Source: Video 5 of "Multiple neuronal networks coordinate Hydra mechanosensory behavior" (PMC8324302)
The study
The authors hold Hydra vulgaris, a small freshwater cnidarian with a diffuse nerve net, in microfluidic chambers about 110 µm tall, press on the body with an air-driven valve, and image calcium in neurons or in epitheliomuscular cells, in whole animals and in animals with body regions cut away.

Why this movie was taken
It is the stimulated, whole (uncut) animal; a companion movie shows an unstimulated one. Endodermal epitheliomuscular cells express the calcium sensor GCaMP7b (green, brighter when calcium rises). The dashed white circle marks the valve (400 µm diameter), which presses down when inflated, here at 22 psi. The dashed blue square is the measured region, the entire frame. Below, the gray trace shows the stimulus protocol (each vertical line is one press) and the blue trace the mean fluorescence of the region; a pale vertical bar marks the current time. About 20 min without stimulation, then presses of 1 s with 30 s off until about 80 min, then about 20 min without. Playback about 100×. No scale bar.

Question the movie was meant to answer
What does calcium in the endodermal epitheliomuscular cells do, where and when, without stimulation and during repeated local pressing?

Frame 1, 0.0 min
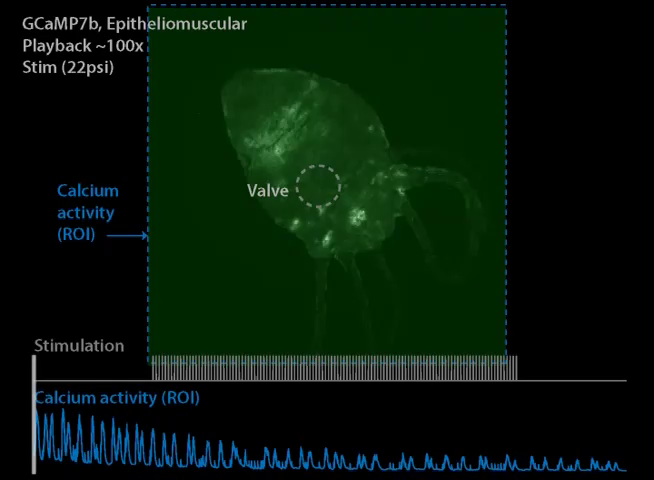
The Hydra is a two-layered tube closed at the foot, with tentacles ringing the mouth. In both layers the epithelial cells are also the muscle. Known anatomy puts ectodermal muscle processes along the body axis and endodermal ones around it. Endodermal contraction alone should therefore narrow the column, yet other work finds both layers active during whole-body contraction bursts, when the longitudinal muscle dominates and the animal shortens. Nerve-net activity is thought to trigger these bursts, and gap junctions between epithelial cells probably help spread excitation. The experiment asks whether pressing one patch of the body column recruits muscle only locally or throughout the animal, against its spontaneous rhythm.

No press has yet been given, and the animal is broad and squat, its tentacles extended. GCaMP7b is brightest in a band across the aboral half, with streaks running crosswise to the body axis as circular muscle processes should, and in patches near the tentacle bases. The tissue under the valve is dim. One frame cannot separate local calcium activity from uneven expression or tissue thickness. The pre-drawn trace starts high and shows repeated peaks before stimulation, so this muscle is spontaneously active; the long decline in baseline and peak height may partly be bleaching.

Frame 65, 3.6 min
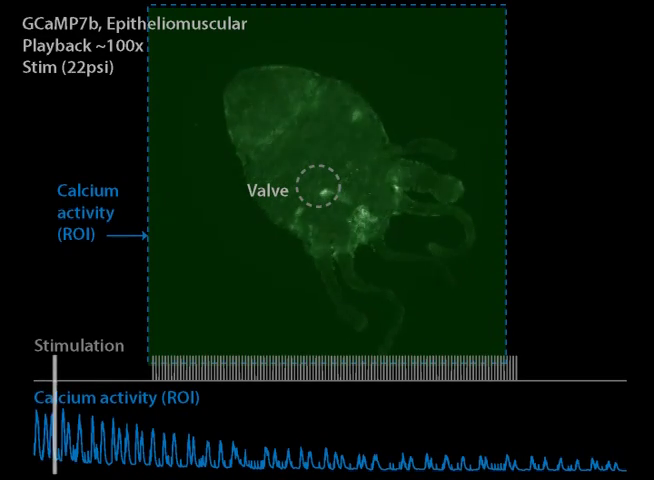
The endodermal muscle is firing spontaneously as one body-wide sheet: with no press given, three separate calcium rises light the column, head and tentacles at about 0.6, 1.8 and 2.9 min, matching three trace peaks, and calcium is back near baseline between them. The second rise is weaker. The tissue under the valve joins each time, so later whole-body brightening cannot by itself be credited to a press. Such broad recruitment probably reflects nerve-net drive plus gap-junction spread, but the sampling is too coarse to show where each event starts.

The tentacles are shorter and thicker during the strong rises and lengthen afterward, while the column, already squat, barely changes.

Local activity continues between events: patches near the tentacle bases persist or shift, and a small spot now glows inside the unpressed valve area. The aboral band in the first frame has faded, so it was largely transient calcium rather than fixed expression or thickness.

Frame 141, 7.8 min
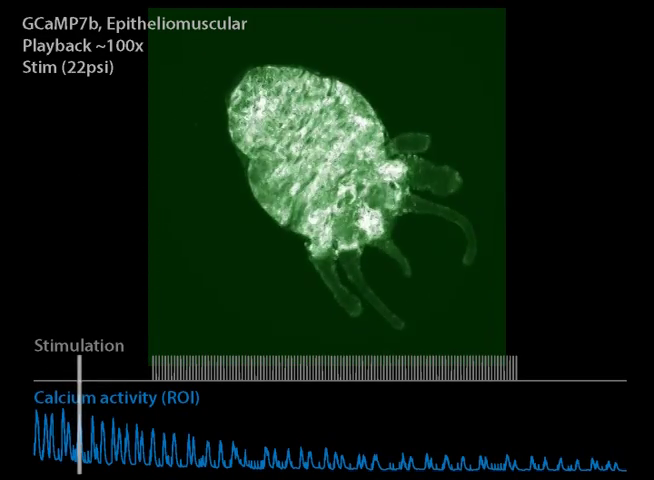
The endodermal muscle keeps its own body-wide rhythm, still without a press. Calcium rises through the column and head at about 4.9 min, again more weakly near 5.8 min (a smaller trace peak), falls by 6.4 min, then rises strongly at 7.8 min. The pattern varies: the aboral end is brightest in the first rise, while the latest is more even, with streaks crosswise to the body axis that fit circular muscle processes. Patches near the head and in the column brighten at 4.3 min, and from 6.4 to 7.3 min a spot in the column, one on a flank and a row across the oral column persist before the last rise. They stay local for nearly a minute, so they may reflect rising excitability but are not clearly its trigger.

The column does respond mechanically: one flank indents in the aboral third during all three rises and smooths between them. This could be local circular contraction or buckling as the tube shortens. Tentacles are shorter at 7.8 min yet dim compared with the body, so unlabelled ectodermal longitudinal muscle probably pulls them in.

Small patches near the head and a spot at the valve site persist in the quiet phase.

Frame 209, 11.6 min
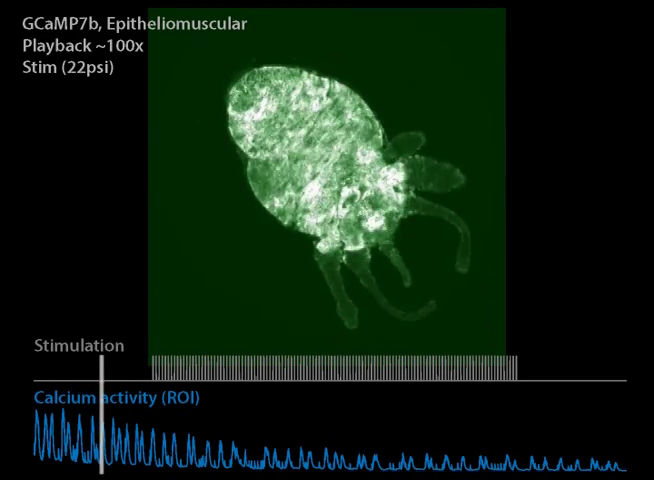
The endodermal muscle alternates between local activity and body-wide firing, still without a press. At 8.4 min the column is quiet, and by 9.1 min a patch around the mouth and adjoining tentacle bases lights up. So this sheet can keep excitation regional, and gap junctions do not automatically carry every local rise through it. A separate spot appears near the foot at 9.3 min; by 9.8 min the foot is intense while the column is only rising, and at 10.0 min the whole sheet fires strongly, still brightest at the foot. The oral patch has meanwhile faded, so this burst seems to begin aborally. Other work places gap-junction-coupled pacemaker neurons in the lower column (PMC3882753), which could drive such a start. Calcium falls by 10.3 min, then rises strongly throughout the column and head at 11.6 min.

Shape now follows calcium more clearly. The column lengthens and tapers toward the foot when quiet, then becomes shorter and blunter at 11.6 min, with the flank indented and the tentacles shortened. Circular muscle alone should narrow and lengthen the tube, so unlabelled ectodermal longitudinal muscle is probably contracting with it. At the 10.0 min peak most tentacles remain long, suggesting their muscle was only weakly recruited.

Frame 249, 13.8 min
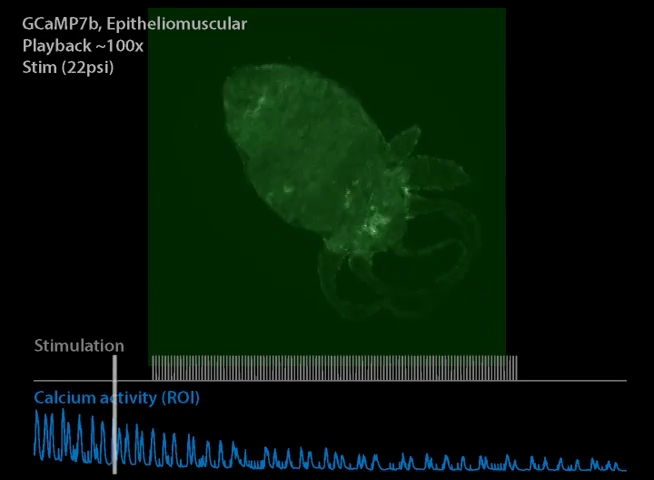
The endodermal muscle completes another spontaneous cycle on a loose rhythm: the last strong rises, at 7.8, 10.0, 11.6 and 13.3 min, are about 2.2, 1.6 and 1.7 min apart. Repeated firing without a press suggests pacemaker-like drive, probably from the nerve net, but not a strict clock. Calcium falls sharply within about 30 s of the 11.6 min rise, leaving the column nearly silent by 12.7 min.

At 13.1 min, the patch near the mouth strengthens and others appear in the oral column, with faint spots farther toward the foot. Within the next 15 s or so the whole sheet fires, brightest at the foot end, which had been almost dark. Scattered local activity may reflect rising excitability, but simple spread from the mouth would not readily explain that foot-end peak.

The column tapers in the quiet phase, becomes blunter with its flank indented at 13.4 min, and is smoothing out and lengthening by 13.8 min as calcium clears. The muscle therefore relaxes quickly; only traces near the mouth and foot remain.

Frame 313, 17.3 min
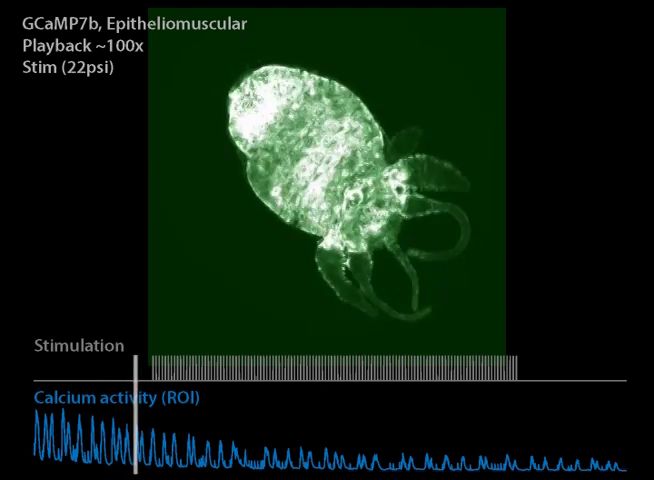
The endodermal muscle keeps firing body-wide without a press, at irregular intervals: the 14.4 min rise follows the previous one by only about 1 min, and further strong rises peak at 15.8 and 17.3 min.

Recruitment order differs between these bursts. Before the 15.8 min peak the head brightens first, at 15.3 min, while the foot is still dim and catches up over about half a minute. At 17.3 min the foot end, almost dark half a minute earlier, is brightest, with a second strong zone in mid-column. The patch near the mouth stays active while the column is silent around 15.0 min and from 16.2 to 17.1 min, so persistent local excitation does not by itself ignite the sheet. Variable order again favours distributed drive, probably from the nerve net, over simple spread from one fixed site.

The flank indents with each rise and smooths between them, while several tentacles draw in at 14.4 and 17.3 min, consistent with repeated contraction and relaxation. This variable spontaneous firing is the baseline for judging the presses.

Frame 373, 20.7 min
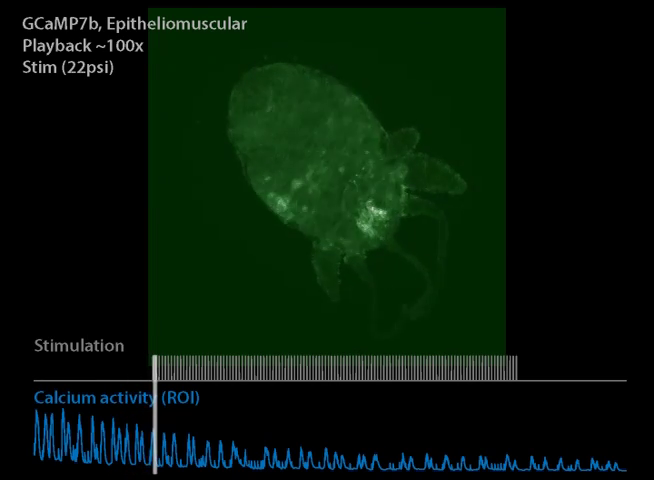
The endodermal muscle reaches the start of pressing still following its own alternation of local and body-wide firing, so the first press cannot be credited with the burst beside it. Calcium clears after 17.3 min, rises strongly through the whole sheet at 18.2 min, and clears again by 18.7 min. At 19.3 to 19.6 min a rounded patch in the oral column and another near the mouth light up while the foot half stays dim. About half a minute later the sheet fires strongly, peaking at 20.0 to 20.2 min with foot and oral column both bright, the flank indented and the tentacles sharply shortened. The trace begins this rise just before the first press mark, at about 20.0 min, and the local activity clearly came earlier.

By 20.7 min, just past that mark, the column is dim and smooth and the tentacles are thin and extended. Only patches near the mouth and on one flank remain. They resemble the earlier spontaneous activity, so a press-evoked origin is unproven. A response lasting seconds could have been missed, and a muscle that has just fired might also be less responsive.

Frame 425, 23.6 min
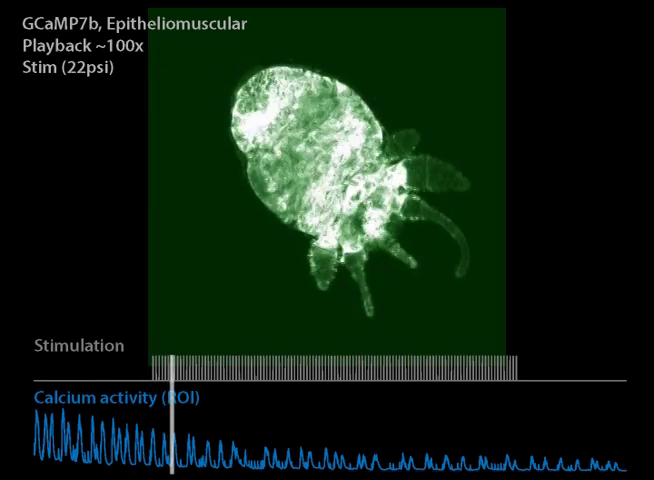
The endodermal muscle keeps its alternation of local and body-wide firing through the first several presses, so the presses are not driving the whole sheet one-for-one. Only two body-wide rises appear, peaking at 22.0 and 23.6 min, and two trace peaks match them. Following the burst beside the first press, their spacing of roughly 1.6 to 1.8 min lies within the spontaneous range, although a press might still shift the timing of an individual burst.

Between bursts, the patch near the mouth persists and the flank patch fades. At 21.3 to 21.6 min a rounded patch glows in the aboral half of the column. It lies well outside the valve site, and similar patches arose before pressing, so it is unlikely to be muscle excited directly under the press. Responses lasting seconds could still fall between samples.

At 21.8 min the foot brightens first while the column is narrow and the tentacles long, and the sheet then fires, strongest at the foot. Calcium clears within about half a minute, and by 23.6 min the whole column and head fire strongly. The flank indents in both rises, but several tentacles clearly shorten only in the second, probably because ectodermal muscle is recruited more fully.

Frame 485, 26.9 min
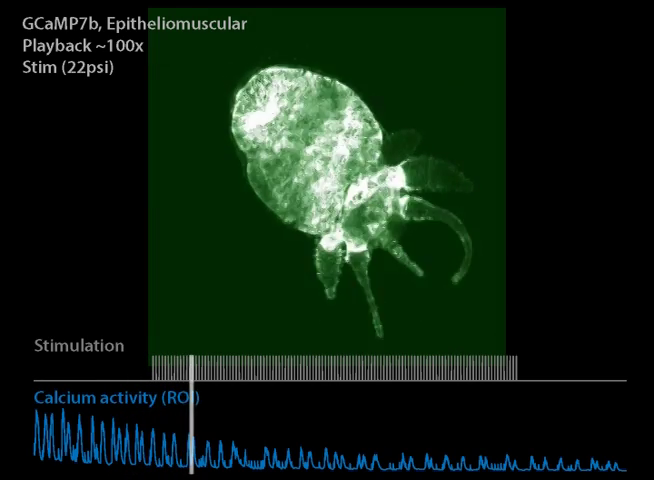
The endodermal muscle now stays silent as a sheet for about 2.5 min, the longest gap so far, while roughly five presses are delivered. This further weakens any one-press, one-burst account; a delaying effect of pressing is possible, but one long gap could also be normal variation.

Calcium from the 23.6 min burst lingers at 24.1 min in a flank patch and the oral column, then clears. One tentacle brightens alone at 24.7 min, and the patch near the mouth persists through 25.8 min without igniting the column, which lengthens and tapers while several tentacles extend.

At 26.0 to 26.3 min the sheet fires, brightest at the foot, with the flank indented but the tentacles still mostly long. Calcium then clears almost completely, and at 26.9 min a second, stronger burst recruits the whole column, a ring of tissue around the tentacle bases and the tentacles, several of which shorten. Because the sheet goes dark between them, this is a paired discharge about 0.7 min apart, whose second member recruits the head more strongly, rather than a single wave travelling from the foot.

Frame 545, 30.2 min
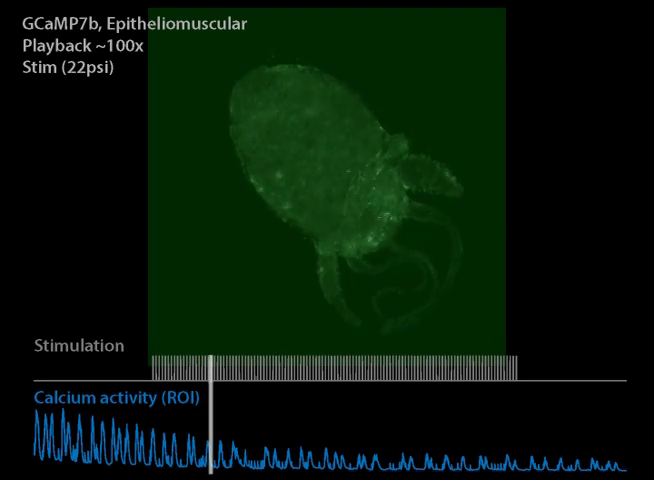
The endodermal muscle again spends most of the interval in local activity and fires as a whole sheet only once, although about six presses are due. About two and a half minutes separate this burst from the one at 26.9 min, a second long gap. This hints at a slower rhythm than before pressing, but drift over time could do the same.

After calcium clears at 27.4 min, the mouth patch and a flank patch persist, scattered spots dot the column at 28.0 min, and the mouth patch peaks near 28.4 min as a tentacle brightens. The spots are too dispersed to mark one pressed area.

By 29.1 min the column and tentacle bases are rising while the mouth region dims, so these neighbouring regions are probably under partly separate neural control. The burst begins at 29.3 min with the foot brightest and the tentacle bases strong. About 15 s later the foot has faded somewhat while the oral column reaches its peak, so the centre of activity shifts within one burst, with several tentacles shortened. At 30.2 min the muscle is quiet, the column long and smooth, and several tentacles extended.

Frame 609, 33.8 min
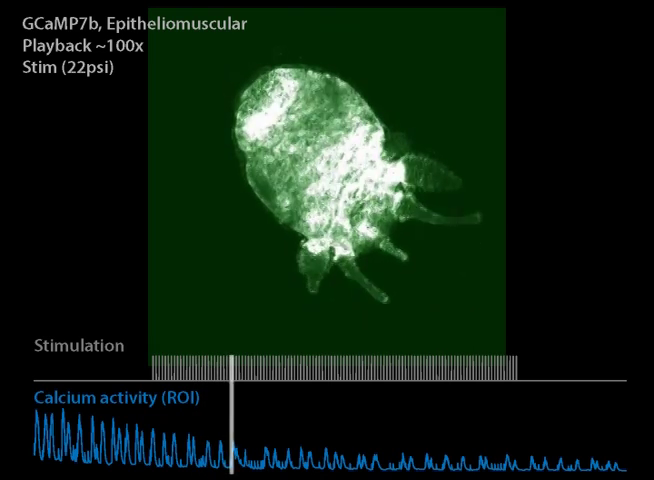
The endodermal muscle fires body-wide twice, peaking near 31.7 and 33.8 min, so bursts stay about two minutes apart. About seven presses are due here, again far more than the bursts.

The two bursts start at opposite ends. At 31.4 min a foot-end patch and the mouth region are active, and by 31.6 min the foot is far brighter than the rest of the raised column, while the tentacles are long. By 32.0 min calcium has mostly cleared, leaving a flank patch. During the following quiet phase, spots around the tentacle bases strengthen by 33.2 min. One tentacle is already short and thick then despite its dim endoderm, so its unlabelled ectodermal muscle is probably contracting independently.

From 33.3 to 33.6 min the head and oral column lead, and at 33.8 min the whole sheet fires, strongest at the foot and in the oral column and tentacle bases, with a weaker middle. A changing lead site and two separated strong zones fit distributed neural drive better than one spreading wave. The column blunts, its flank indents and the other tentacles shorten, consistent with both layers contracting.

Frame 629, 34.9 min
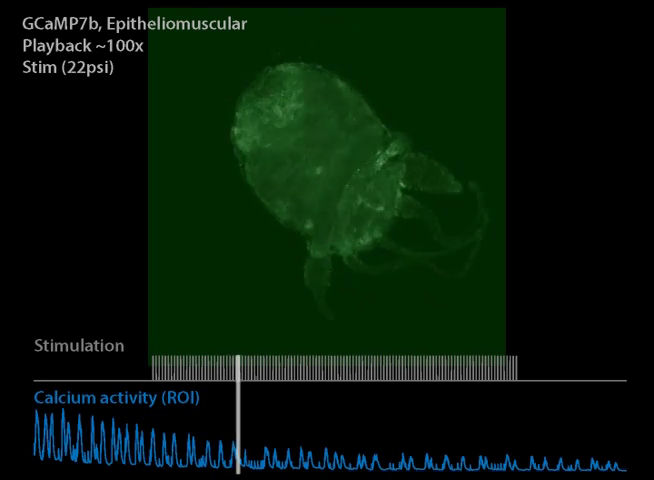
The endodermal muscle sustains this burst for about 40 s, probably through repeated discharges, then shuts off quickly. Calcium drops partly by 33.9 min, and several tentacles start to extend. At 34.5 min the oral column and tentacle bases strengthen modestly again and the tentacles shorten, while the foot zone keeps fading. The renewed tentacle shortening makes a second pulse more credible than measurement flicker. As in the pair near 26.9 min, the later pulse favours the head, so foot and oral muscle can be re-excited separately.

By 34.7 min, roughly 12 s later, most of the sheet is dim. Because calcium can clear that fast, slow removal alone would not explain the preceding plateau. Two presses fall due in this interval, but their timing cannot be tied to the second pulse.

By 34.9 min the column is smooth and most tentacles are long and thin. Two stay thick despite dim endoderm, again suggesting that tentacles are controlled individually.

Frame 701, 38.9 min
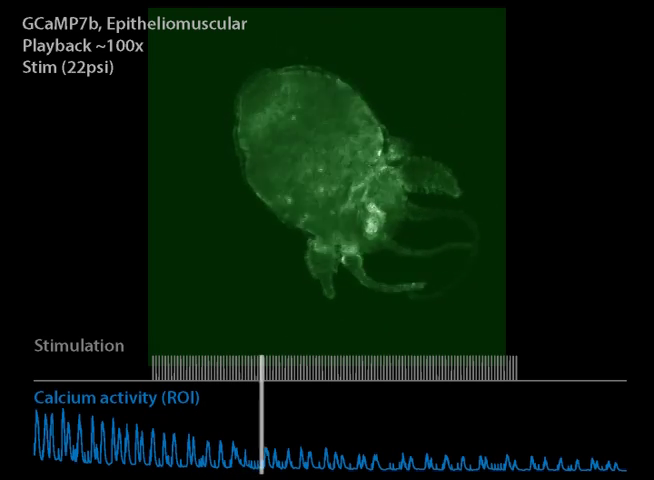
The endodermal muscle fires one brief body-wide burst at 35.8 min, then withholds another for about three minutes while roughly six presses fall due. That burst lights the foot, oral column, tentacle bases and several shortened tentacles around a weaker middle, and is gone about 15 s later. The long silence afterward could mean that pressing delays bursts, although slow drift could do the same.

During the silence the trace carries a run of small, sharp peaks spaced at about the press interval and falling close to the press marks. At 37.3 min, for example, the column, foot and head brighten faintly and one tentacle draws in, just after a mark. Presses therefore probably evoke brief, weak calcium responses that stop short of a burst, though compression may add to the signal.

The muscle is also active locally. Spots light the mouth region and oral column at 35.6 min, and a foot patch lingers alone at 36.2 min. By 38.2 min a large patch near the tentacle bases, one tentacle and scattered column spots are strongly active. At 38.9 min that patch is shrinking while the column rises, more in its oral half, and two tentacles have shortened or curled, so this is probably a burst's onset.

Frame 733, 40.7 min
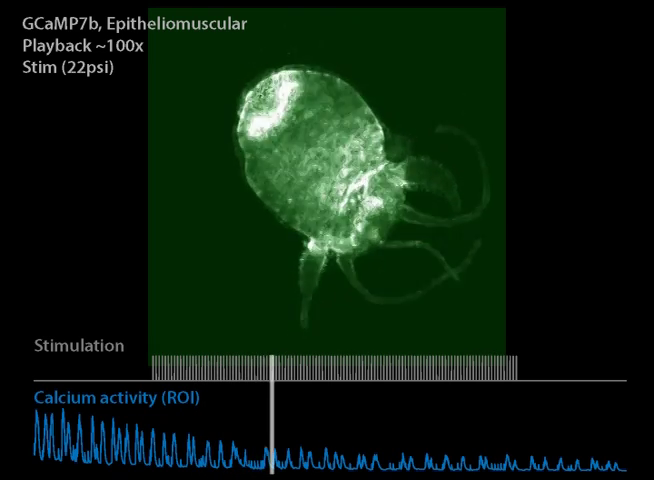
The endodermal muscle ends its silence with two body-wide bursts about 1.5 min apart, so whatever delayed firing did not persist, although pressing continued. About three or four presses fall due here, again more than the bursts.

The rise under way at 38.9 min becomes a strong burst by 39.2 min, brightest in the foot and around the oral column and tentacle bases, with a weaker middle. Oral activity led only the onset: the foot joins within about 20 s without an obvious wave crossing between them, favouring distributed neural drive. Tentacles shorten, then extend as calcium clears by 39.8 min.

Activity then narrows to a ring-like patch, probably encircling the mouth, plus a small foot spot. At 40.7 min the foot and oral column fire together again, yet most tentacles remain long. Calcium is already falling about 15 s later and the tentacles still have not drawn in, so the ectodermal longitudinal muscle was probably only weakly recruited. One formerly thick tentacle has lengthened while another stays thick, supporting individual control.

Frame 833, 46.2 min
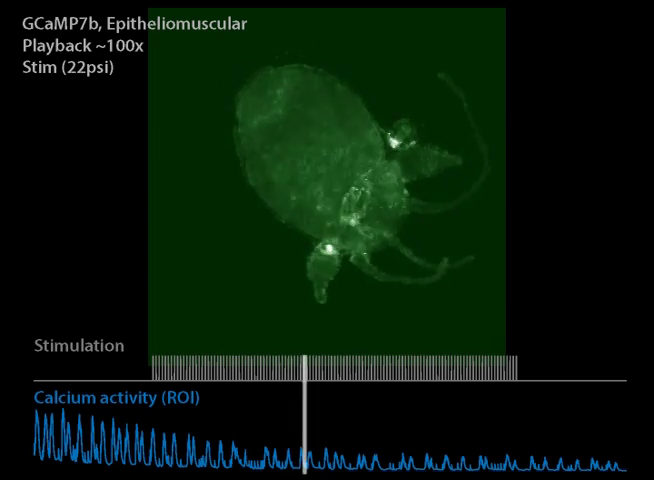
The endodermal muscle keeps firing body-wide a little over two minutes apart while about ten presses fall due, so firing still follows an internal rhythm more closely than the stimulus. After the 40.7 min burst clears, the sheet fires strongly at 42.9 min and again at 45.1 min, then is dim by 46.2 min. The first is most intense in the oral column and around the tentacle bases, with the foot also strong and several tentacles shortened; the second favours the foot. Weighting therefore differs between bursts, again favouring distributed drive, probably from the nerve net.

Between bursts, excitation stays around the head. Patches near the mouth are active from 42.0 min, about a minute before the first of these bursts, and return at 44.0 min without igniting the second for another minute. One tentacle lights alone at 44.4 min.

A rounded knob beside the head is a tentacle that was long at the start and already stubby before pressing began. Its base brightens from about 41.6 min and stays bright through the quiet phases. At 46.2 min another thick tentacle has shortened with a bright base, while others remain long. Local tentacle contraction can therefore outlast the burst, although prolonged calcium in the knob could also reflect irritation or damage.

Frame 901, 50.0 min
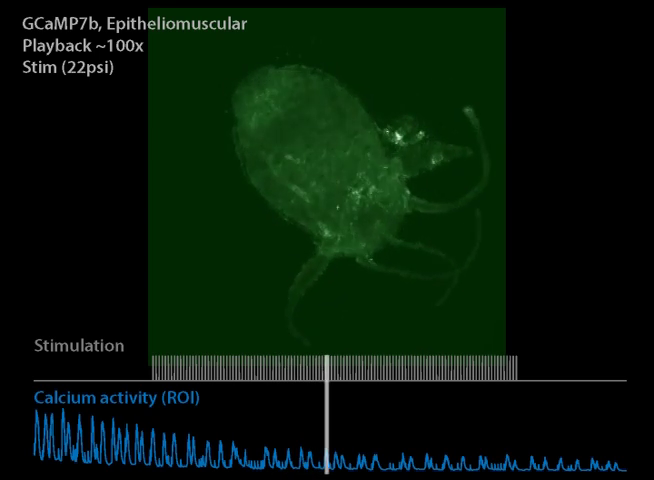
The endodermal muscle fires strongly body-wide twice, at 46.4 and 49.3 min, with a weaker rise at 48.2 min, while about seven presses fall due, so bursts still do not follow presses one-for-one. Recruitment differs between them: the first is strongest in the oral column and tentacle bases, the weak one raises mainly the oral half while the foot barely joins, and the last starts at the foot, which then shines with the oral flank around a dimmer middle. One animal thus weights its regions differently from burst to burst, as variable nerve-net drive could produce. The strong ones indent the flank and clear within about 40 s.

Between the two strong bursts, activity moves from a band along the head at 47.5 min to the tentacle bases at 48.0 min, joins the weak oral rise, then shrinks before the last burst, arguing against simple build-up from the mouth.

The thick tentacle with the glowing base begins lengthening by 48.1 min and is long and thinner at 50.0 min, its base spot largely gone. This reversal makes lasting damage there less likely and favours sustained local contraction. The knob is different: its bright base has broken into scattered specks, suggesting tissue breakdown.

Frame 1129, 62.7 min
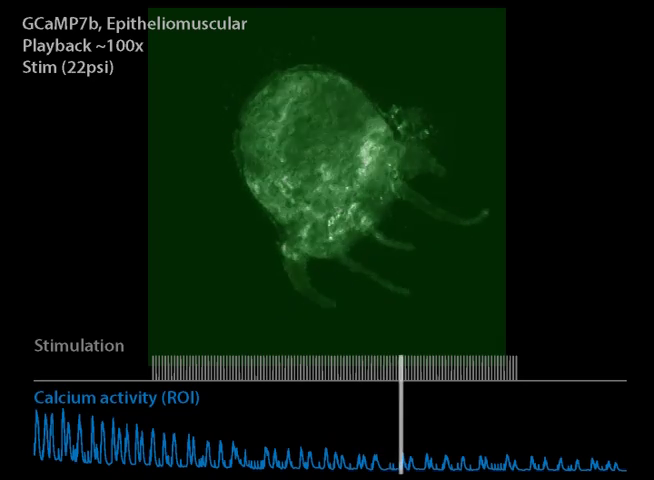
The endodermal muscle keeps its own irregular bursting while about 25 presses fall due; only six body-wide bursts appear, at about 51, 52, 55, 56, 57.6 to 58 and 62.4 min. At 52.1 min the foot, oral column and tentacle bases fire around a weaker middle, and most tentacles shorten. By 54.2 min they have lengthened again. The pair at 54.9 and 55.8 min differs: the foot dominates and tentacles stay long in the first, while several shorten in the second.

Between bursts excitation returns to the head, as a band with two lit tentacles at 56.4 min while the column is dim. After 58 min there is no burst for over four minutes, the longest gap so far, with only small rises at 60.2 and 61.8 min, both close to press marks. At 60.2 min one tentacle draws in and lights. A delaying effect of pressing remains possible but unproven. The silence ends at 62.4 min with foot, oral column and tentacle bases bright and tentacles shortened; by 62.7 min calcium is fading.

The column stays broad at 60.6 min despite low calcium, so its shape may reflect ectodermal tone or fluid filling.

The knob is now a cluster of specks that do not brighten with the bursts, so this former tentacle has probably broken down and lost coupling.

